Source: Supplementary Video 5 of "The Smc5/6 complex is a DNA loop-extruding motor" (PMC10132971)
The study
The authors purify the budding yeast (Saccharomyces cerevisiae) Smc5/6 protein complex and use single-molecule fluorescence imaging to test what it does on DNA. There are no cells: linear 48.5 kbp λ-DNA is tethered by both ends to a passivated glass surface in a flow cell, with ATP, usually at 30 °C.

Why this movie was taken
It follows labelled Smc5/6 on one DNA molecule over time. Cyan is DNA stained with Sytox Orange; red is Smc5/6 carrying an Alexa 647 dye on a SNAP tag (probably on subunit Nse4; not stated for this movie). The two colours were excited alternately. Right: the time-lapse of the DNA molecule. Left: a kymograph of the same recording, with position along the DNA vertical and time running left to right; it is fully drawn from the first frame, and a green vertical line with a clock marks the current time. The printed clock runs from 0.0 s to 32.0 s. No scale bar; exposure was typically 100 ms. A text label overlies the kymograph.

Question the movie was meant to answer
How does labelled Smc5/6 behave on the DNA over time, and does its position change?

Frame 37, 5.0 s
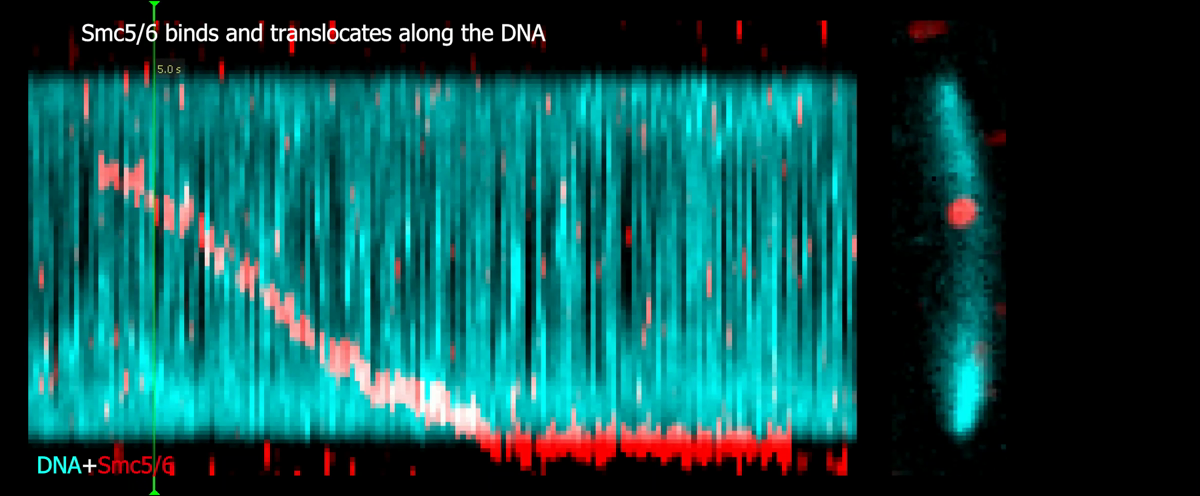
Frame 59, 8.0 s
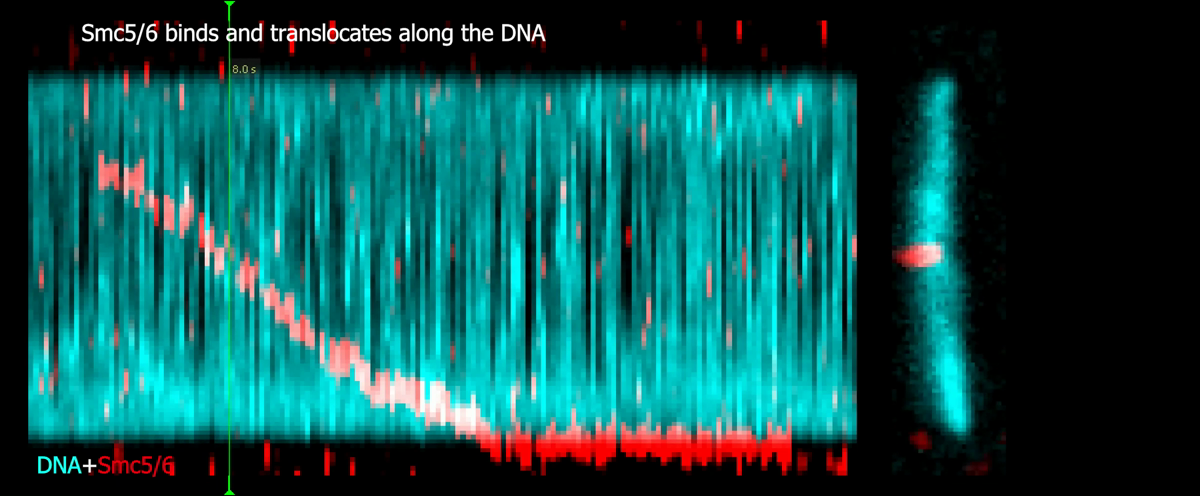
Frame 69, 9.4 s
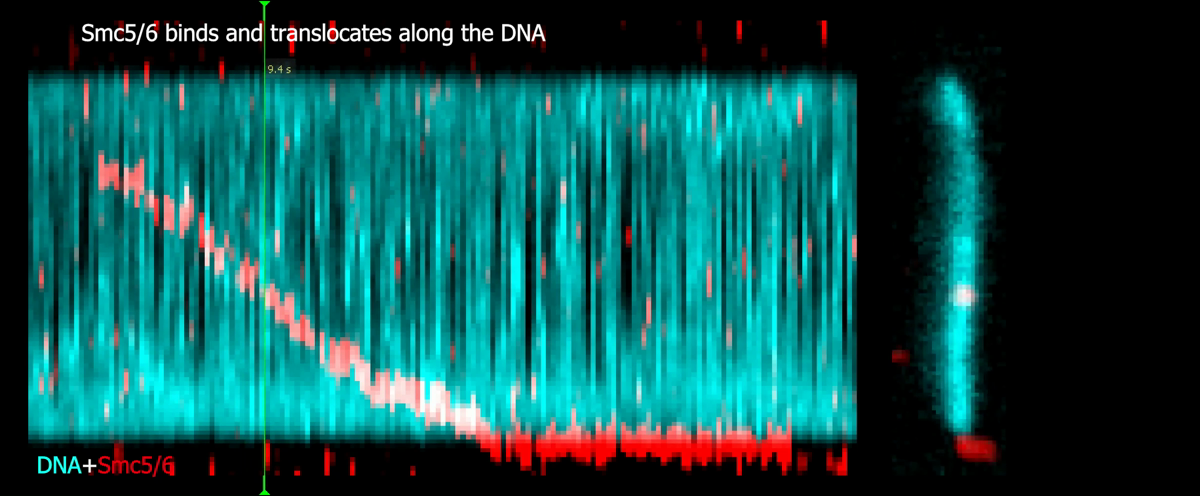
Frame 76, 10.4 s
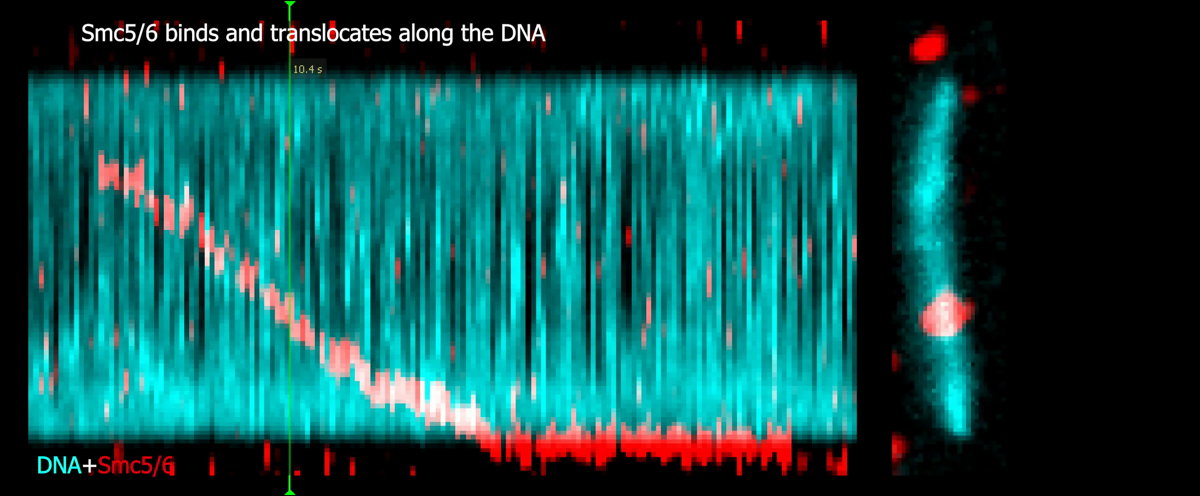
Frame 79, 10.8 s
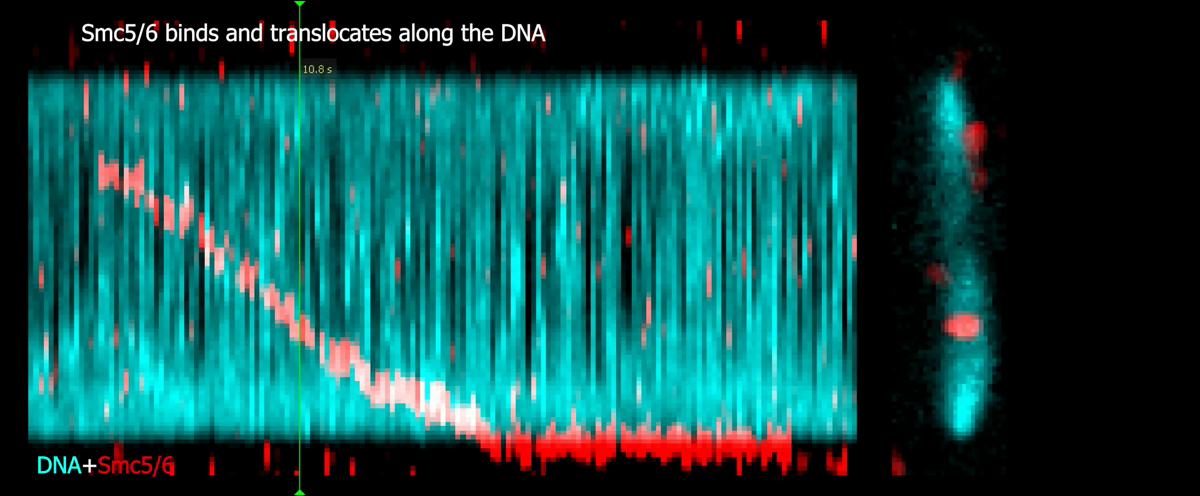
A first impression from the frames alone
One Smc5/6 signal crosses most of the DNA in one direction with no growing DNA cluster. Seen: the signal lands at 2.8 s and reaches the far tether by about 18.4 s without a sustained reversal, averaging roughly 2.4 kb/s if the DNA is evenly stretched. The DNA stays slack and no lasting bright DNA spot travels with it. Established: related SMC complexes usually turn slack tethered DNA into loops in this kind of assay. Inference: here the complex walks without looping, so its DNA grip or stoichiometry may differ from that of a looping complex. The movie's own label announces translocation, so the authors know of the motion. The open part is why this complex does not loop.

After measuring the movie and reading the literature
A single Smc5/6 walks DNA without looping it
In this one recording, a labelled Smc5/6 complex travels steadily along most of a DNA molecule without gathering a growing loop, which the source paper already reports and explains by single complexes walking and pairs making loops.

Smc5/6 belongs to a family of ring-shaped motors known for reeling DNA into loops. In this movie one labelled complex (1 of 1 long tracks) lands about a quarter of the way along a tethered DNA and walks to the far end instead. 

What could not be tested comes first. No ATP-free, mutant or Nse5/6-free movie exists here, and the red display is saturated, so cause rests on the paper's figures, not on my pixels. 

What is seen holds. The spot lands at 2.8 s and reaches the end at about 18.4 s, averaging about 2.4 kb/s with little reversal. The MSD exponent is 1.9, or 1.6 with the noisiest position measure. DNA at the spot does not build up: slope -0.006 kb/s (95% CI -0.047 to 0.031). Synthetic loops of 0.1 kb/s or faster would be seen; 0.05 kb/s would not. A related test on Video 4 finds a loop of 3 to 7 kb. Late frames are a fast replay. 

One detail needs correcting. The report calls the DNA slack, but scale bars put its ends about 9.6-9.7 um apart, about 0.60 of contour. The paper finds looping rare, about 6%, above that. Tension may help keep this molecule unlooped; that is inference. 

The question posed as open is answered in the source paper. Fig. 3a is this event, and Extended Data Fig. 7 shows its one-step bleaching and directed MSD. About 80% of 45 non-looping complexes walk, 32 tracked ones average 1.5 kb/s, and over 90% are estimated to be single. Looping needs two complexes, and Nse5/6 raises the walking fraction from 18% to 87%. An AMP-PNP example stays put. The guess about stoichiometry agrees with the paper; the claim that the reason is open does not. Labelling of 68% still allows a dark partner in this one molecule. 

Other movies are controls: 0 of 3 repeat a clean walk, 3 of 3 loop. The nearest separate study opened, PMC9756111, saw diffusion rather than one-way walking. 

Two leftovers are unproven. The complex slows after about 14 s, though its speed also rose mid-run. A DNA excess of about 0.25 kb travels with it, above 38 of 38 time shifts, but it declines in one measure, looks wider than the spot, and comes from one processed video. The finding as posed is already published and scores low.

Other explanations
1) TENSION HELPS BLOCK THE LOOP. For: extension about 0.60; the paper finds about 6% loop formation above 60%, about 0.5 pN. Against: paper's bleaching statistics and Nse5/6 effect. The test (same complex on slacker DNA) cannot be run here. Contribution in this molecule: 0.35. 
2) FLOW OR DRIFT. For: DNA is brighter toward the end it moves to and flow is not stated for this movie. Against: DNA ends stay fixed; in the same assay other complexes are immobile or diffusive and an AMP-PNP complex stays. No opposite-direction walker was measured in a movie. 0.03. 
3) PURE DIFFUSION. For: about 5% of the paper's non-looping complexes diffuse; exponent falls to 1.6 with the noisiest position measure. Against: exponent 1.9 otherwise, D fitted at zero, 7.4 um net. Below 0.02. 
4) A LOOP HIDDEN BY NOISE. Loops growing at 0.1 kb/s or more are excluded; one at 0.05 kb/s or slower is not. 0.03. 
5) A PARTNER WITH NO DYE. For: 68% labelling. Against: population estimate above 90% monomers. 0.08.

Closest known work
PMC10132971 (opened; source): same molecule, same conclusion; nothing is left as new in the main finding. 
PMC9756111 (opened, passages): yeast Smc5/6 on DNA curtains moves by 1D diffusion and forms oligomers; differs in being undirected. 
PMC9684126 (opened, passages): Smc5/6 associates dynamically with dsDNA on stretched DNA; no directed walking in the passages read. 
PMC10191858 (opened, passages): biochemistry for a looped DNA segment captured by Smc5/6, proposed as an intermediate in translocation; no imaging of a moving complex. Nearest to the small DNA excess; what would be left as new is seeing such a segment travel with a walking complex, which is not established here. 
PMC9122525 (opened, passages): simulations of SMC translocation by loop-capture steps of 60-200 nm at low tension; theory only. 
Terakawa 2017 (condensin translocates): seen only as a reference in a check, not opened.

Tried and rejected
Loop growing at 0.1 kb/s or faster: rejected, with synthetic loops and Video 4 as positive controls; slower growth not excluded. Diffusion: rejected. Slowing as an effect of uneven DNA only: not fully rejected. It remains in DNA content (1.8 against 2.7 kb/s), but it is weaker there, coincides with the bright end, and the first third is also slower than the middle. Red leak as the whole source of the DNA excess: unlikely, not excluded; green is about 7 grey levels under red spots off the DNA against 2 elsewhere, near my cut-off of 8. Video 6 as a clean repeat: rejected, its spot jumps about 40 of 95 rows in about one frame on short slack DNA, much faster than walking, before looping. The first crop in a check missed the panel and was discarded.

